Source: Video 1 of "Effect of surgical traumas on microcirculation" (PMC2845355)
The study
The authors raise fasciocutaneous flaps with a thin extension of deep fascia in the lower limbs of patients with distal leg or foot defects. They mount the still-perfused fascia on a glass slide under natural tension and watch its live microcirculation (arterioles, capillaries, venules) while applying one of three surgical manoeuvres: diathermy, crushing with microforceps, or clamping of the flap pedicle.

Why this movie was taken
By its number and its citation in the text it belongs to the diathermy part. A microneedle in a needle holder is brought to a chosen vessel under the microscope, and the diathermy probe is touched to the holder so that current passes through the needle (25–100 watts). Single view, Olympus microscope, 10× lens, stated magnification ×160. No stain or fluorescent marker is described. The only printed label is the author's name; there is no clock or scale bar, and real timing is not stated. Nothing in the frames names the manoeuvre, so the match rests on file order and text.

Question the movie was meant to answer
What, if anything, does diathermy current do to a vessel in the fascia and to the blood flow in it?

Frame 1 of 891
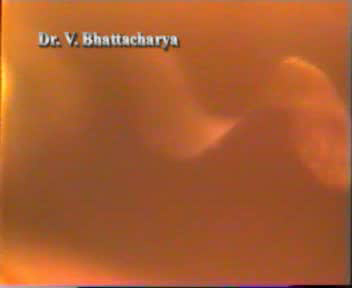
The living tissue here is human deep fascia, a thin collagen sheet still fed by its flap pedicle, so arterial pressure should keep driving blood through its vessels. Human leg deep fascia contains arterioles, capillaries and venules in both of its layers (PMC3010771). Arterioles wrapped in smooth muscle set resistance and can constrict, capillaries of bare endothelium and pericytes exchange oxygen and solutes, and thin-walled venules collect the blood. No stain is described, so haemoglobin in the red cells should supply the contrast: a perfused vessel would appear as a darker, streaming column.

Diathermy, the manoeuvre this movie is assigned to, tests that flow with heat. From other work, high-frequency current heats tissue resistively, denaturing plasma and red-cell proteins, shrinking wall collagen and injuring endothelium. A vessel might therefore narrow, fill with coagulum or rupture, and the open questions are which of these happens and how far stasis spreads along connected branches.

The state of the circulation cannot yet be read, because no vessel wall, branch or red-cell column is resolved. Two smooth pale hollows of similar shape alternate with a darker body along an S-shaped line. That regularity suits the surface of an instrument held between fascia and lens better than folded tissue, though one frame cannot settle it. There is no baseline for calibre or flow, and no injury is shown.

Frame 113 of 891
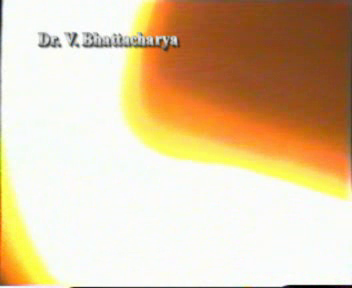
The fascia's circulation is still hidden, because a rigid body, probably an instrument, lies across the view and is being moved. Its S-shaped pale hollows and the mottled patch beside them keep their form while they slide together, first slowly and to and fro, then quickly at the end. Heat-shrinking collagen or a contracting vessel would change shape or calibre locally, and soft fascia dragged like this would be expected to bend.

The glare now filling most of the field is unlikely to be a diathermy flash. It enters gradually along one side and then expands as the dark body shifts away, leaving a blunt corner and a straight lower edge. Light passing around the end of an opaque, hard-edged instrument explains this best, although thick, light-blocking tissue cannot be fully excluded.

No vessel or red-cell column is resolved, so perfusion still has no baseline, and neither current delivery nor injury can be inferred.

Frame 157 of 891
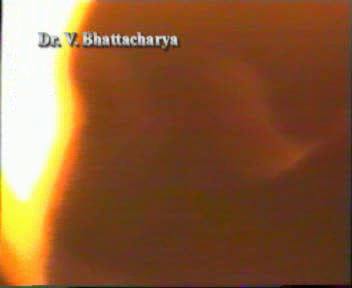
The fascia's circulation is still out of view, and what moves here is a rigid instrument rather than living tissue. The dark body has a blunt corner and a row of similar scalloped teeth, which keep their form as it swings back and forth across the field. Fascia dragged this way would be expected to bend, and heated collagen to shrink.

Near the end a second toothed edge faces the first across a lit gap, and the two then meet, so this is probably a pair of jaws opening and closing. A serrated needle holder would suit diathermy, but forceps would suit crushing, so the shape does not identify the manoeuvre.

The faint curved line that remains once the body closes up has the same shape as the early pale hollows, which were therefore probably the seam between meshed teeth. The swings in background brightness follow the amount of light the instrument blocks, so they are probably camera exposure, not heat. With no vessel or red-cell column resolved, there is neither a flow baseline nor evidence of injury.

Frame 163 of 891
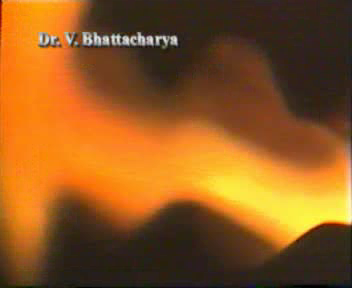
The fascia still shows no response to injury, because what fills the view is a two-jawed instrument opening and closing with no tissue seen in its grip. The dark mass splits into two facing rows of scalloped teeth; the gap opens abruptly, then narrows as both edges come together, each keeping its shape. This confirms the opposing jaw suspected earlier, and the faint curved line in the previous frame was probably the seam between meshed jaws rather than a tissue fold.

A grip on fascia should leave a sheet bridging the teeth, bunched and emptied of blood, but none is visible, though glare could hide a thin membrane. Nor is a microneedle visible in the gap, as a loaded needle holder should show. Empty, closing jaws therefore make crushing forceps a more serious alternative to diathermy, without settling it. The brightness dims while the gap is still wide, so it reflects camera exposure, not heat. Flow remains unmeasured.

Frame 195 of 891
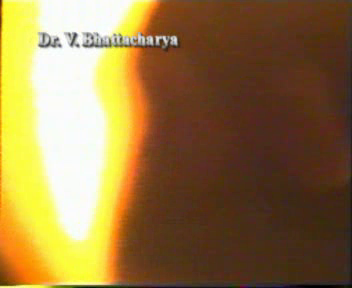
The fascia's circulation remains unobserved, because the jaws close, open and close again several times without visibly engaging living tissue. The facing teeth mesh until almost no light passes, open wide, shut, part slightly, shut, open wide a second time, and end closed. They return to the same shape each time, with no sheet drawn between them and no blanched or blood-stained strip left after release. This strengthens the reading of an empty instrument, probably being demonstrated or tested before use.

If fascia had been gripped this way, compression would be expected to squeeze red cells out of capillaries and venules and to tear endothelium, exposing collagen to platelets. None of that can be claimed here. The repeated closing keeps crushing a serious alternative to diathermy, although a needle holder could be worked the same way. The glare at each wide opening fits a camera still adjusted to the dark closed jaws, so it is not evidence of a spark or heating.

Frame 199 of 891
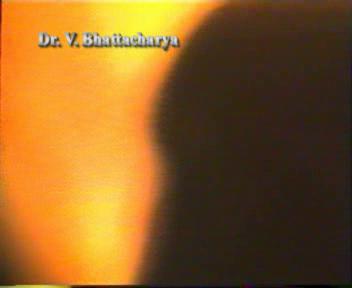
The fascia shows no circulatory response in this interval; the only visible event is one more wide opening and closing of the jaws. One toothed edge stays in view while the other leaves it, and two frames later the closed mass is back with the same rounded, notched outline, as rigid metal would be and as heat-shrunken or crushed collagen would not. No strand of tissue trails from it, so there is still no sign that it has gripped or touched a vessel.

The uncovered strip is now informative, because the camera has settled and it is no longer saturated. It looks smooth, with no darker haemoglobin-filled line crossing it. That does not mean flow has stopped: the instrument's own edge is blurred, so the fascia is probably out of focus, or not yet under the lens. The brief glare came as the gap opened and fits exposure lag rather than current. Perfusion before any injury remains unmeasured.

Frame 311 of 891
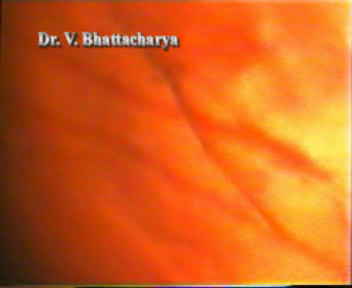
The fascia is now in view for the first time, and it is perfused: blood is probably already streaming in one of its vessels. The jaws open and close twice more and leave, and the focus then settles on a connected set of vessels. In the second half of the interval, once the picture is clearer, light and dark stretches travel along the lower part of the long vessel, toward the point where a thicker, blood-filled branch meets it. Red-cell-rich and plasma-rich stretches passing through an open lumen would look like this, whereas the tissue on either side stays still. The contrast is weak, so confidence is moderate.

A haemoglobin-coloured veil with a ragged margin seems at first to cover the branching lines and then to draw back. It fades while the vessels sharpen in step and hold their places, so defocus and easing exposure explain it better than free blood. Calibre appears steady once the view clears.

Dark specks beside the upper long vessel might be coagulum or debris. No grip, needle contact or rupture is visible, so this is a usable, if blurred, baseline of flow.

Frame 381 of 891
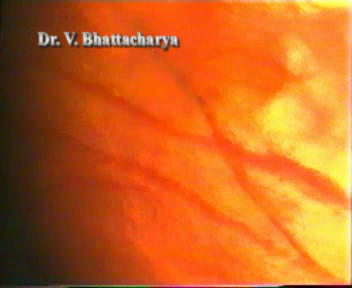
The fascia's circulation is running at the start of this interval, and no injury response follows. Until the view blurs, light and dark stretches keep moving along the lower part of the long vessel toward the junction, as red cells and plasma carried through an open lumen would. The direction is unchanged from before. No such movement stands out in the thick branch or in the vessel running roughly parallel, but they are blurrier and may be densely packed with red cells, so this does not mean they are still.

The vessels then vanish into an even haemoglobin-coloured haze and return with the same branching pattern, slightly displaced. That fits refocusing or tissue movement, since bleeding or coagulation would probably leave some branches altered. The blood-coloured patch beside the long vessel keeps its shape, so it is probably fixed in the tissue.

The thick branch now appears to continue across the long vessel as a thinner one, so this is a junction or crossing of arterioles or venules. The crisper, seemingly wider columns reflect focus, not proven dilation. The greyish upper part of the long vessel, ending near a dark speck, could hold coagulum or lie under debris or a blurred needle.

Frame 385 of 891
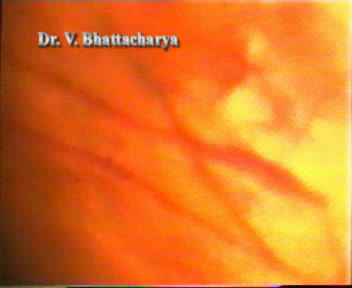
The fascia's vessels show no response to injury in this interval; the network is carried sideways as a unit and softens slightly out of focus. The junction, the thick branch and the parallel vessel below it keep their spacing and angles, whereas constriction or heat-shrinking collagen would probably alter calibre or pull neighbours together locally. The paler, blurrier columns therefore do not show emptying.

The shift brings more of the thick branch into view. Its blood-filled column fades at a blunt taper, with perhaps a faint line turning away beyond it. The vessel probably dives out of the focal plane or bends into thicker tissue; a clotted, pinched or cut end cannot be excluded, but none was seen forming.

The greyish stretch of the long vessel travels with the network, which makes attached material or altered contents somewhat likelier than a separately held needle. The interval is too short and too shifted to follow red cells, so it neither adds to nor takes from the flow seen before.

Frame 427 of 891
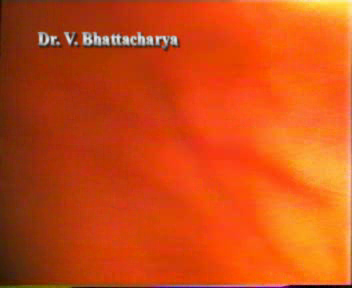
The fascia's network stays open and blood-filled through this interval, and its changes are those of focus rather than of blood. At first the network sharpens with its junction, thick branch and parallel vessel unchanged, so nothing has constricted or emptied. Everything then blurs, as if the sheet were pushed or refocused in depth, and returns briefly in the crispest view so far. In it the long vessel, the thick branch and the thin line bending away from its taper are all traceable, with fibrous texture between them.

Within two frames the view softens again. The pale patch beside the junction dulls to a haemoglobin-coloured tone while the thick branch stays traceable along the same course to its taper. Sharpness collapses at the same moment, so light spreading from blood-rich tissue around the patch explains this better than blood seeping over the surface, and no breach in a vessel is visible.

The tissue beside the greyish stretch of the long vessel darkens, possibly under an approaching instrument, but no needle or contact is resolved. A faint drift of texture along the parallel vessel early on is too weak to count as flow. Diathermy injury is not shown.

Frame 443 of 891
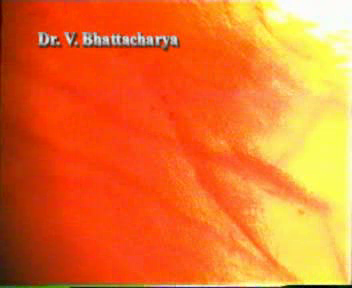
The fascia's network comes through this episode intact and still filled with blood, with no injury response visible. It vanishes entirely into haze, with a darker edge passing along one side, then returns abruptly with the same junction, thick branch and long vessel. Refocusing, or something moving near the lens, explains this better than bleeding, and the pale tissue beside the junction is as pale as before the blur.

A ragged haemoglobin-coloured zone borders the junction and fills part of the angle between the two vessels. It could be extravasated blood or thicker, blood-rich tissue, and the harsh exposure exaggerates its edge.

The thick branch's taper leads into a thin line bending away, making a narrower continuation likelier than a cut end. The overexposure that brings this out also washes away the greyish tone of the upper long vessel, so nothing can be said about its contents, though dark specks remain beside it. Red cells cannot be followed through the haze.

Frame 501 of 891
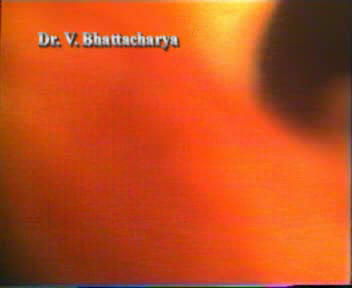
The fascia is now clearly perfused: red cells stream along the vessel that runs roughly parallel to the thick branch. Paler gaps and darker clumps follow one another along it at a steady pace, one of them covering about a fifth of the view's width in some 30 frames, while lines traced just beside the vessel show no such movement. Alternating plasma gaps and red-cell trains in an open lumen explain this, and it runs to the same side as the flow seen earlier in the lower long vessel.

The network holds its layout and shows no convincing change of calibre. The thick branch gives off, or receives, a fine side vessel near its middle and continues from its taper as a thin, bending one. No streaming stands out in the thick branch itself, but a uniformly packed column would hide it. A wide segment joined by several slender vessels would suit a collecting venule, although an arteriole cannot be excluded.

The long vessel's upper part looks grey and dark beside the redder thick branch; coagulum, deoxygenated blood or overlying material all remain possible.

The network then blurs out as a dark, rounded body enters, probably the instrument held above the focal plane. No contact or current is resolved, so this is flow before any visible injury.

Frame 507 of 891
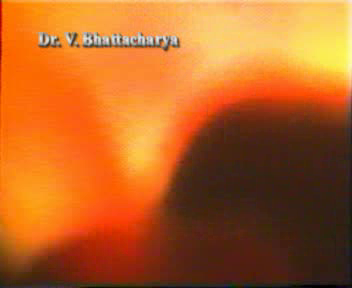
The fascia cannot be read here, because the instrument sweeps across it while the vessels are too blurred to show any circulatory response. The dark body advances quickly, keeping a rounded end with a notch beside it until that end nears the edge of view. That is rigid behaviour, compatible with the toothed jaw seen earlier, and unlike spreading coagulum or charring.

A pale wedge between blood-coloured tissue and this body lengthens and shifts along with the advancing edge. Carrying of the whole preparation or refocusing could do this; pressed fascia, folding or squeezing red cells out of a compressed patch, could look similar. Contact is therefore not established, and even if it occurs the displacement is mechanical and says nothing about heating.

The reddish rim around the body, broadening into a red mass below it at the end, could be draped or thick, blood-rich tissue as well as blur, so it is not evidence of bleeding. The overall darkening reverses almost at once, as exposure would. No needle, current effect or vessel closure is visible.

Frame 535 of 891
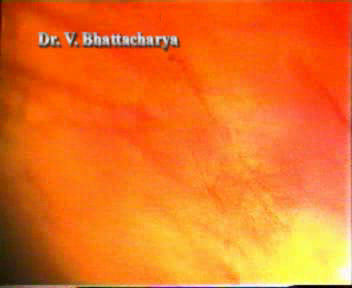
The fascia, still out of focus, is probably being carried through the view together with the instrument. The pale wedge slides away along with the dark body, which argues against a patch of tissue pressed locally. As the dark body leaves, a smooth red mass stays behind and then barely moves. It lets long-wavelength light through, as thick, blood-rich tissue would; a gloved finger or a fold of flap could look the same.

The view then changes abruptly to focused fascia, by rapid refocusing or an edit. Thin, blood-filled vessels run obliquely toward a patch of very fine, tangled lines, perhaps a capillary mesh, although collagen fibres or scattered blood could contribute. I cannot match the earlier junction or thick branch here, so differences are not evidence of closure. The pale patch beside the mesh is overexposed and cannot be called blanching or coagulation. Flow and current effect remain unread.

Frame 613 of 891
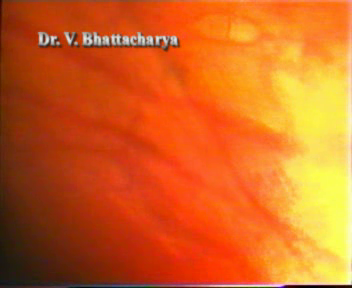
The fascia's vessels remain filled with blood, and the earlier network has probably returned. A long vessel with a greyish upper part and dark speck meets a thick, tapering branch, with ragged blood-coloured tissue in the angle between them, much as before. If the match holds, neither vessel has emptied.

Whether blood still moves in them is another matter. No streaming can be seen in the long vessel or in the vessel running parallel, where red cells streamed before the instrument crossed. Stasis would do this, but these stretches are now darker or bordered by glare and lack fine detail, so loss of flow is only a possibility. The fine side vessel and the bending continuation are not traceable either, and both would lie in or near the overexposed tissue.

The branch emerges from a diffuse margin, then its tip advances somewhat further than the surrounding landmarks drift. Blood seeping from a breached wall could spread this way, but improving focus and easing overexposure explain it at least as well. The speckled patch is present throughout, so it may be scattered red cells or tissue texture rather than new bleeding.

A rimmed, partitioned oval, probably air or fat, moves with the tissue. No needle contact or local narrowing is resolved.

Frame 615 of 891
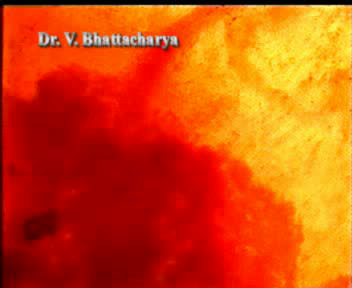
The fascia now carries what is probably a large pool of extravasated blood, but the bleeding itself was not filmed. The whole scene and its framing change within two frames, which indicates an edit, so neither the rate of bleeding nor its trigger can be read.

A dense, haemoglobin-rich mass with a ragged margin hides the tissue beneath. It thins toward one lobed border, as blood spreading between or over collagen layers would. A broad, blood-filled band runs into the mass and is probably a vessel feeding or draining it, perhaps the one that was breached, although no tear is visible. The speckled pale fascia beyond may hold scattered red cells.

The small dark body within the pool could be coagulum, charred tissue or debris. Rupture by diathermy would fit, but so would crushing or a cut, and I cannot match this site to the earlier junction. This mass is far denser than the earlier veils, so those are poor evidence of comparable bleeding.

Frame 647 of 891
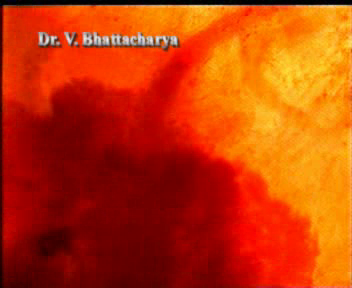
The blood-coloured mass is not visibly growing, so this interval gives no sign of active bleeding. It sits still at first, then the dark body within it, the notched margin and the thin lobe all shift together with the neighbouring fascia and come partly back, keeping their spacing. Loose liquid blood would probably spread or lag when the sheet is moved, so the red cells are more likely clotted or trapped between collagen layers. I called this a pool of extravasated blood too confidently: a thick, well-perfused piece of tissue would behave the same way.

The broad vessel holds its calibre and can be followed further as it arches away from the mass, with no narrowing or tear. It and the mass look darker, but the pale fascia dims too, so this is not evidence of coagulation or deoxygenation.

A faint greyish shadow appears above the mass late on, possibly an instrument out of focus. No contact, current or red-cell streaming is resolved.

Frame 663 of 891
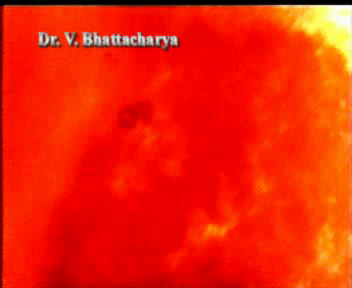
The blood-coloured mass is being carried through the view as one coherent piece, slowly and then faster at the end, with no sign that it is bleeding or dispersing. The dark body, the pale flecks beside it and the ragged border travel together, which again favours clotted or trapped red cells, or thick blood-rich tissue, over free liquid blood. The mass looks much paler, but the neighbouring fascia brightens to saturation as well, so camera exposure explains this better than blood washing out or returning flow.

More of the interior is now visible, and it is uneven, with irregular pale gaps and a mottled thinner flank. Blood spread between collagen bundles or fat lobules could look like this. The dark body resolves into a rim around a paler centre, so a bubble or fat droplet now seems as likely as my earlier coagulum or char.

The broad vessel leaves the view without visible narrowing or rupture. Flow, contact and current effect remain unread.

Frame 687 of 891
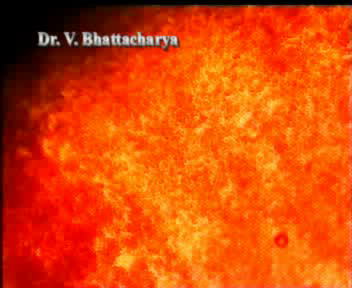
The blood-rich mass sits almost still for most of this interval, without spreading, draining or breaking up, so there is again no sign of active bleeding. As focus improves, the dark body within it resolves into a cluster of two or three smooth rings with clear centres. These are most likely air bubbles or fat droplets, so my earlier coagulum or char now looks unlikely. Heated tissue water can form steam bubbles, but none is seen forming or growing here.

The view then changes abruptly, probably through an edit or a fast move to another site. The tissue there is finely granular, with haemoglobin-rich patches and paler gaps, and one isolated ring. This could be a thin layer of extravasated or clumped red cells over collagen, or simply thicker tissue in sharper focus. No vessel can be followed into it, so it cannot be called an after-effect of diathermy. The dark curved corner may be an instrument or the edge of the illuminated field. Flow remains unread.

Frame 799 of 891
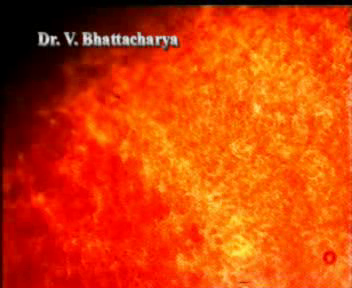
Blood is streaming across this site, probably outside any vessel. Fine grains and clumps, most likely aggregated red cells, keep entering on one side and travel the same way throughout the interval. The haemoglobin-rich zone moves as a loose mass, fast enough to cross the height of the view in roughly 180 frames, while the grains just beyond its margin go faster and veer away from it, and those on the far side slow again. Neighbouring bands sliding at different speeds are the mark of a fluid; a sheet of tissue carried by the operator would move as one.

The ring and a small dark speck do not join this stream. They drift several times more slowly and in another direction, pausing midway, so they probably sit on tissue or glass and report the small movement of the preparation. The ring neither grows nor splits, so an existing air bubble or fat droplet remains likelier than steam.

No wall borders the stream, which suits red cells spreading over or between collagen layers after a vessel was breached, although one very wide vessel filling the view cannot be fully excluded. Continuing bleeding would supply such a flow; gravity or tilting could drive it too. The dark corner stays nearly fixed, favouring the edge of illumination over char. No vessel or current is seen, so the cause is not shown.

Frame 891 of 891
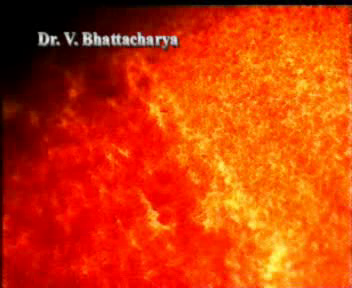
The stream of blood continues to the end without a pause, so red cells are still moving at this site when the movie stops. Pale gaps inside the haemoglobin-rich zone and the grains beyond it are carried the same general way as before, the grains faster than the zone and shearing along its margin. The small dark speck, and the ring until it leaves the view, drift slowly in another direction, so they mark the nearly still tissue or glass and the blood is what moves.

The gaps deform only gradually while they travel, so the dense zone behaves like closely packed or loosely aggregated red cells carried as a plug. Firm clot fixed to the fascia would not advance past the ring and speck. The zone comes to fill more of the view because it is being carried in; drift and sharper focus add to this. A continuing supply would fit blood still escaping from a breached vessel, but drainage by gravity, tilting or a fluid film on the slide could also drive it.

The movie ends without a followed vessel, a visible breach or visible current. The stream therefore shows that blood keeps flowing, probably outside vessels, but not what let it out.

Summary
Human deep fascia, still fed by its flap pedicle, is perfused through arterioles, capillaries and venules (PMC3010771), and haemoglobin makes its blood-filled vessels visible. Frame numbers are the only clock.

Until about frame 211 a rigid, toothed two-jawed instrument fills the view, opening and closing repeatedly without visibly gripping tissue. From then to about 491 the fascia shows a branching network: a long vessel, a thick tapering branch and a parallel vessel. It is alive with flow. Red-cell trains and plasma gaps probably stream along the lower long vessel (273–341) and clearly along the parallel vessel (449–489), with no convincing calibre change; the passing veils are blur and exposure. The instrument crosses at about 499–533, out of focus. The network probably returns at 545–613, still filled, but no streaming can be detected in it.

After an edit at 615, a dense blood-rich mass with a broad vessel running into it appears already formed, and moves as one piece until about 685. At a last site (687–891) granular blood streams one way throughout, in bands of differing speed with no vessel wall, while a ring and a speck barely drift.

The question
The movie does not answer what diathermy does, because no current, needle contact or moment of injury is visible. It does show flow before the instrument crosses, and later a mass probably of blood and a stream that is probably extravascular. That sequence would fit vessel rupture with bleeding. Edits separate the sites, however, and neither later site can be matched to the baseline vessels. The missing streaming at 549–613 may be stasis, but darkness and glare could hide flow. No narrowing, char or coagulum is shown forming.

The manoeuvre itself is doubtful. In the same study's Videos 3 and 4 a thin dark needle is brought to the vessels, followed by charred tissue in one, and by fading vessel columns and clusters of bubbles in the other. Here only toothed jaws appear, so crushing by forceps is at least as likely as diathermy.

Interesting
Blood at the last site shears: grains beside the dense zone outrun it and those on the far side lag (687–891). Red cells may be spilling over or between collagen layers from a breached vessel, or draining by gravity. Confidence is high that fluid is moving, moderate that it is outside vessels, low that bleeding is still active. Levelling the slide and then briefly occluding the pedicle would separate them, since only bleeding should stop.

Red cells run in trains separated by plasma gaps in the parallel vessel (449–489), yet the thick branch shows none. The branch could be a packed collecting venule, or hold slow or still blood. Confidence is high for streaming, low for vessel type. A labelled plasma tracer with smooth-muscle actin staining would tell.

The blood-rich mass keeps its ragged margin and shows no internal streaming (615–685), unlike the last site. It may be clotted or trapped between collagen layers, or be thick tissue. Confidence is moderate that it is cohesive, low that it is a haematoma. Gentle irrigation and fibrin staining would test this.

